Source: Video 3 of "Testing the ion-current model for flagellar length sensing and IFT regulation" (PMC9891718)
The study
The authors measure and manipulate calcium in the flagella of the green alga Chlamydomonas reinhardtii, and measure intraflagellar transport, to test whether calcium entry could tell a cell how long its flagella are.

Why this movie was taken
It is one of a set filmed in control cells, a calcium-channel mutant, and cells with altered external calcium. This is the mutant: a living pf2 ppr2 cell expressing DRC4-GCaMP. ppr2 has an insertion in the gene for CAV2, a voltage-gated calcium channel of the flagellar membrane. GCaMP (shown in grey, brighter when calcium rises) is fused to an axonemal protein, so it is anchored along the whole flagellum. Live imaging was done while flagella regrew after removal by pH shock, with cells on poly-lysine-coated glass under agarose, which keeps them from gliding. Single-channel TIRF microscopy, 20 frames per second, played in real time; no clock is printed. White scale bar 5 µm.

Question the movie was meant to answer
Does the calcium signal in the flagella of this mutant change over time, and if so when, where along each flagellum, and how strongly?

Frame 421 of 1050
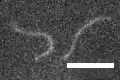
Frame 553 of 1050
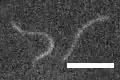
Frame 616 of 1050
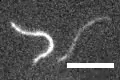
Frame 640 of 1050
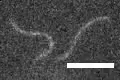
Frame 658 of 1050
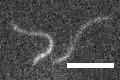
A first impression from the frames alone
Whole-flagellum calcium bursts start at different sites and can run in either direction, including from the outer end toward the probable base. Seen: bursts at 5.4 and 13.0 s fill from the lower, probably proximal, end outward. Those at 23.7 and 25.8 s light the outer part first and the lowest 1-2 µm last. Those at 30.5 and 40.1 s begin around the bend or middle. The bend barely moves, so changing glass contact does not set the order. Known: CAV2 is enriched distally in wild type and carries the photoshock influx. Inference: the membrane is excitable along its length even with CAV2 disrupted, and no single pacemaker site or supply from the cell body is needed. An outer-end start is the least expected case in a mutant of the distal channel.

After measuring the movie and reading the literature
Mutant flagellar calcium bursts start from either end
In one flagellum of one alga with a disrupted calcium-channel gene, 2 of 11 whole-length calcium bursts started in the outer part and filled inward, while most of the others filled from the base outward.

What could not be tested comes first: there is one ppr2 calcium movie, no residual-channel measurement, no channel block and no diffusion model. The mechanism is therefore open.

What is seen is solid within that limit. The left flagellum of this cell fires eleven whole-length calcium bursts, and they do not all begin in one place. Two, peaking at 24.1 and 26.0 s, begin in the outer part: one about 5-6 µm from the lower end, the other in the outer 2 µm. The lowest 2 µm follows 0.12-0.19 s later. Five bursts clearly fill from the lower end outward. The burst at 32.9 s starts at the lowest micron; those at 16.5, 30.8 and 40.2 s start near the middle or almost at once. A threshold far below saturation keeps the sign. The flagellum shifts by no more than about a third of a pixel and its partner stays flat. Cell-body glow and the published labels make the lower end very probably the base.

The other movies change what is surprising. Over the same stretch of flagellum, the two cells with intact CAV2 gave 26 outer-first, 2 inner-first and 20 unclear bursts of 48; the mutant cell gave 2, 9 and 1 of 12. Published CAV2-intact kymographs often slant the same tip-early way by eye. An outer start is thus the usual direction in the CAV2-intact cells filmed, and the mutant cell's base-first bursts are the departure. This agrees with the authors' statement that ppr2 loses influx most distally; they do not discuss onset order.

Several measurements weaken that contrast. A third of the mutant's inner-first lags are under 25 ms, below the 100 ms sampling. A second method left 21 of 39 CAV2-intact bursts unclear. Rise cross-correlation peaks at zero lag in most flagella. Inner-first bursts also occur with CAV2 present, in Video 4. With one mutant cell, cell-to-cell variation is the leading rival.

The first reader's interpretation is partly supported. No single fixed site starts every burst in this flagellum. Supply from the cell body is hard to reconcile with outer-first bursts. But excitability along the membrane is not shown: the front is much slower than electrical spread, diffusion with local gating may suffice (inference), and many local events fail to spread.

The nearest opened paper is the source itself, whose Fig. 3A plots these bursts unanalysed. What is left as new is the onset order. Measuring edge slopes in the authors' 182 mutant and 272 control data points would settle it. Key earlier papers could not be opened.

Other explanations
1. Contact, focus or motion artefact, 0.04. For: TIRF is depth-sensitive. Against: steady ridge, flat other flagellum, order reverses between bursts.
2. Saturation or baseline bias, 0.03. For: some pixels saturate. Against: low threshold keeps slope signs; a fixed bias could not reverse.
3. Passive diffusion from one open site into a saturating sensor, 0.25. For: speed is compatible; lower-end amplitude is reduced at 24.1 s (55 versus ~80; 84 versus ~100 at 5.7 s). Against: far-end signal still large; delays look nearer linear than quadratic; some bursts are near-simultaneous. Not modelled.
4. Separate local events coinciding, 0.1. For: 2.1 and 5.7 s show a proximal step, then near-simultaneous outer filling. Against: graded inner onsets in the outer-first pair.
5. Residual CAV2 in ppr2 starts the outer-first bursts, 0.3. Not testable here.
6. Cell-to-cell variation explains the direction difference between movies, 0.55. For: one mutant cell against two others; inner-first events also occur in Video 4. Against: published CAV2-intact kymographs from several other cells slant tip-early by eye.

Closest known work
Nearest opened: PMC9891718 (source, passages and figures): same movie plotted; distal influx reduced in ppr2. New here: the measured onset order of each burst.
PMC5111745 (opened, passages): flagellar elevations independent of the cell body and of the other flagellum; cell-body waves of 10-30 µm/s from the apex. Same: independent compartments, similar speed. Differs: no start site along the flagellum, no CAV2 mutant.
PMC13505981 (opened, passages): flagellar kymographs, spike frequency, amplitude and cis/trans synchrony; no direction in passages read, no CAV2 mutant.
PMC3555763 (opened, abstract only): flagella generate elevations independently.
PMC11621555 (not opened): CAV2 in ammonium chemotaxis.
Collingridge 2013, Fujiu 2009 and Fort 2021, cited by the source, were not found in the open collection and not read; they may describe propagation.

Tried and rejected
Saturation, focus or motion, and illumination change as causes of the order: rejected. Order of decay: in the two outer-first bursts the lower end decays only ~0.1 s earlier; others show no consistent order. Slope fits in Videos 1 and 4 are noisy because the basal 1-3 µm is dim in TIRF, so a matched window was used. Some Video 1 and 4 lags are too long for one front (for example -861 ms) and probably join separate events; they inflate uncertainty in the outer-first count. Video 9 too coarse. Diffusion not modelled.

